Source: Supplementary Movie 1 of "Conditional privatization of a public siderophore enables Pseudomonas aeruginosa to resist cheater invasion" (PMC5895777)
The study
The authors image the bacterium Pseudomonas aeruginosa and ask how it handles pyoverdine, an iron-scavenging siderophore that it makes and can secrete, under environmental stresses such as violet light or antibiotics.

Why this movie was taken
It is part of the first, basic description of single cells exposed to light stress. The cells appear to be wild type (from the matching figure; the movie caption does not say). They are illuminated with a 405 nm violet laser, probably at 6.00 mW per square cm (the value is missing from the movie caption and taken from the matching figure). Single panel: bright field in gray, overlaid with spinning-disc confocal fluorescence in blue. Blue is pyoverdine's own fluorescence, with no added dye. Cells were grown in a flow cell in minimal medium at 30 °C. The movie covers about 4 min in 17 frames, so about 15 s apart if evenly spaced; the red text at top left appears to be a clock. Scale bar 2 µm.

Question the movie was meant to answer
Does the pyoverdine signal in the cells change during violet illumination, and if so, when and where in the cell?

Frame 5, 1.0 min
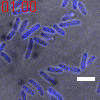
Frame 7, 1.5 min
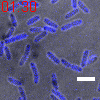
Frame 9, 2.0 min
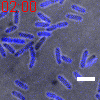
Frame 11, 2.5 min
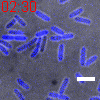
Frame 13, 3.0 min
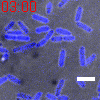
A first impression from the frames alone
A rod abruptly loses its pyoverdine-channel signal but keeps a dark, sharp cell body. Seen: the rod is grainily loaded along its whole length at 1:45, dim from end to end at 2:00, and still dim at 2:15 and 2:30, while the cells touching it keep gaining. Its bright-field interior stays dark and its outline sharp, so bulk cytoplasm seems to be kept while the fluorescent molecule is lost. Inference: the outer membrane may have become permeable and emptied a periplasmic pool, or efflux may have opened, without lysis. If so, one cell reports both where the pool sits and what holds it in. A sudden loss also suggests that much of the rising signal is a small, releasable or quenchable molecule and not fixed, protein-bound autofluorescence. Sudden quenching by iron, or collapse of an NADH-like autofluorescent pool, would look similar.

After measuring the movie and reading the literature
One bacterium dims as its neighbours keep glowing
Under violet light, 1 of 11 matched rod-shaped bacteria (or a dim replacement that landed in its place) was about half as bright 15 seconds later while its neighbours kept their blue glow; a second movie shows 4 of 11 usable cells suddenly losing both blue glow and a dye, but the cause was not tested in either movie.

The tests that would settle this, namely continuous tracking, a membrane-leak dye, compartment markers and z-stacks, do not exist in these movies. What follows separates what is seen from what is guessed.

Pyoverdine is the iron-scavenging molecule of Pseudomonas aeruginosa, and its blue glow rises in cells under violet light. The first reader saw one short rod lose that glow between 1:45 and 2:00 with its outline still sharp.

The drop is real as a measurement at that position. Of 11 rods matched across the two frames, this one falls from 95±8 to 54±5; the ten others change by 15 units at most, three of them falling by 12 to 14. Line profiles and a capsule fit agree. About 55% above background is lost, from a cell that was only moderately bright. The darker bright-field body is not specific to it: the whole field changes focus at that frame.

The cause is open. Place and angle carry over, but 15 s separate the frames and cells here move and leave; this one tips up at 2:45 and is gone by 3:00. An unexposed newcomer would have about the brightness seen, that of cells in the first 45 s. Four of five apparent late arrivals were already bright, two on few pixels; one was dim. I put true loss by one cell at 45% and replacement at 35%.

In Supplementary Movie 2, 4 of 11 usable, nearly stationary cells drop abruptly in both blue and an oxidation dye, with a dark body kept. So sudden loss without visible lysis does occur under violet light. The dye should sit in the cytoplasm, so leakage of both membranes would fit better than selective emptying of the periplasm. Two results go against a simple leak: most of the blue had already faded gradually, and green rose again in three of the four cells. These events also come minutes later than the one in question. Movies 3 to 6 cannot test it.

The paper reports accumulation, oxidation, end-state damage and population-mean efflux. I found no abrupt single-cell loss, with the later text searched by keyword only. The nearest known result is propidium iodide uptake without evident lysis in Pseudomonas fluorescens under 405 nm light; E. coli also becomes leaky, and reversible pyoverdin release is known in SBW25.

Verdict: one partial event of uncertain identity, most likely ordinary light damage or cell turnover. What remains new is at most the timing in four Movie 2 cells.

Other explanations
(1) Cell replacement, about 35%: the frame-8 rod left and an unexposed cell landed within 15 s. For: cells turn over; the level 51-60 equals that of cells in the first 15-45 s (medians 52, 58, 63) and creeps up; the rod is loosely held, tips up and leaves by 3:00; a hazy dim newcomer (36) appears at frame 17. Against: same place and angle; 4 of 5 apparent late arrivals measured were already bright (143, 168, 172, 179), though two rest on only 9-11 pixels and arrival was judged by eye. (2) Focus or tilt, about 10%: frame 9 has a field-wide focus change and the rod later stands up. Against: ten neighbours change by at most 15; loss even along the rod; outline sharp in three frames. (3) Efflux opening or iron quenching of pyoverdine, about 7%: not separable by these pixels; neither predicts by itself the loss of dye in Movie 2. (4) Display, noise or bleaching, about 3%: no clipping, about 4 SE, equally exposed neighbours keep their signal. The gradual blue decline in most Movie 2 cells after about 3:30 (median 165 to 51) is separate and could be bleaching, leakage or display.

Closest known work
Nearest: PMC8005082 (passages opened): 405 nm light makes Pseudomonas fluorescens take up PI without evident lysis; same 'permeable but body kept' idea, but bulk staining, and the authors doubt rapid disruption. PMC5068139 (passages opened): 405 nm makes E. coli leaky (SYTOX entry, nucleic-acid release); population assays. PMC10873284 (passages opened): periplasmic pyoverdin accumulates at poles and is reversibly released, single-cell time-lapse in SBW25; linked to regrowth, not sudden under light. PMC5509375 (abstract only): single-cell timing of LL-37 membrane permeabilization and oxidative stress in E. coli. Left as new, at most: the within-10-to-20 s timing of joint blue and dye loss in 4 of 11 Movie 2 cells; the single Movie 1 event adds little by itself.

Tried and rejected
Whole-frame defocus as sole cause (neighbours keep their signal); clipping; time offset between channels (no displaced twin in frame 9); tilt gradient (quarters even). Failed measurements: automatic segmentation and capsule fit at frame 8 (target merges with touching rod); Movie 2 points with area near 700 px and the whole 'smallleft' trace (segmentation failure); the frame-14 right-edge arrival box (7 pixels, mixed values) was not counted.

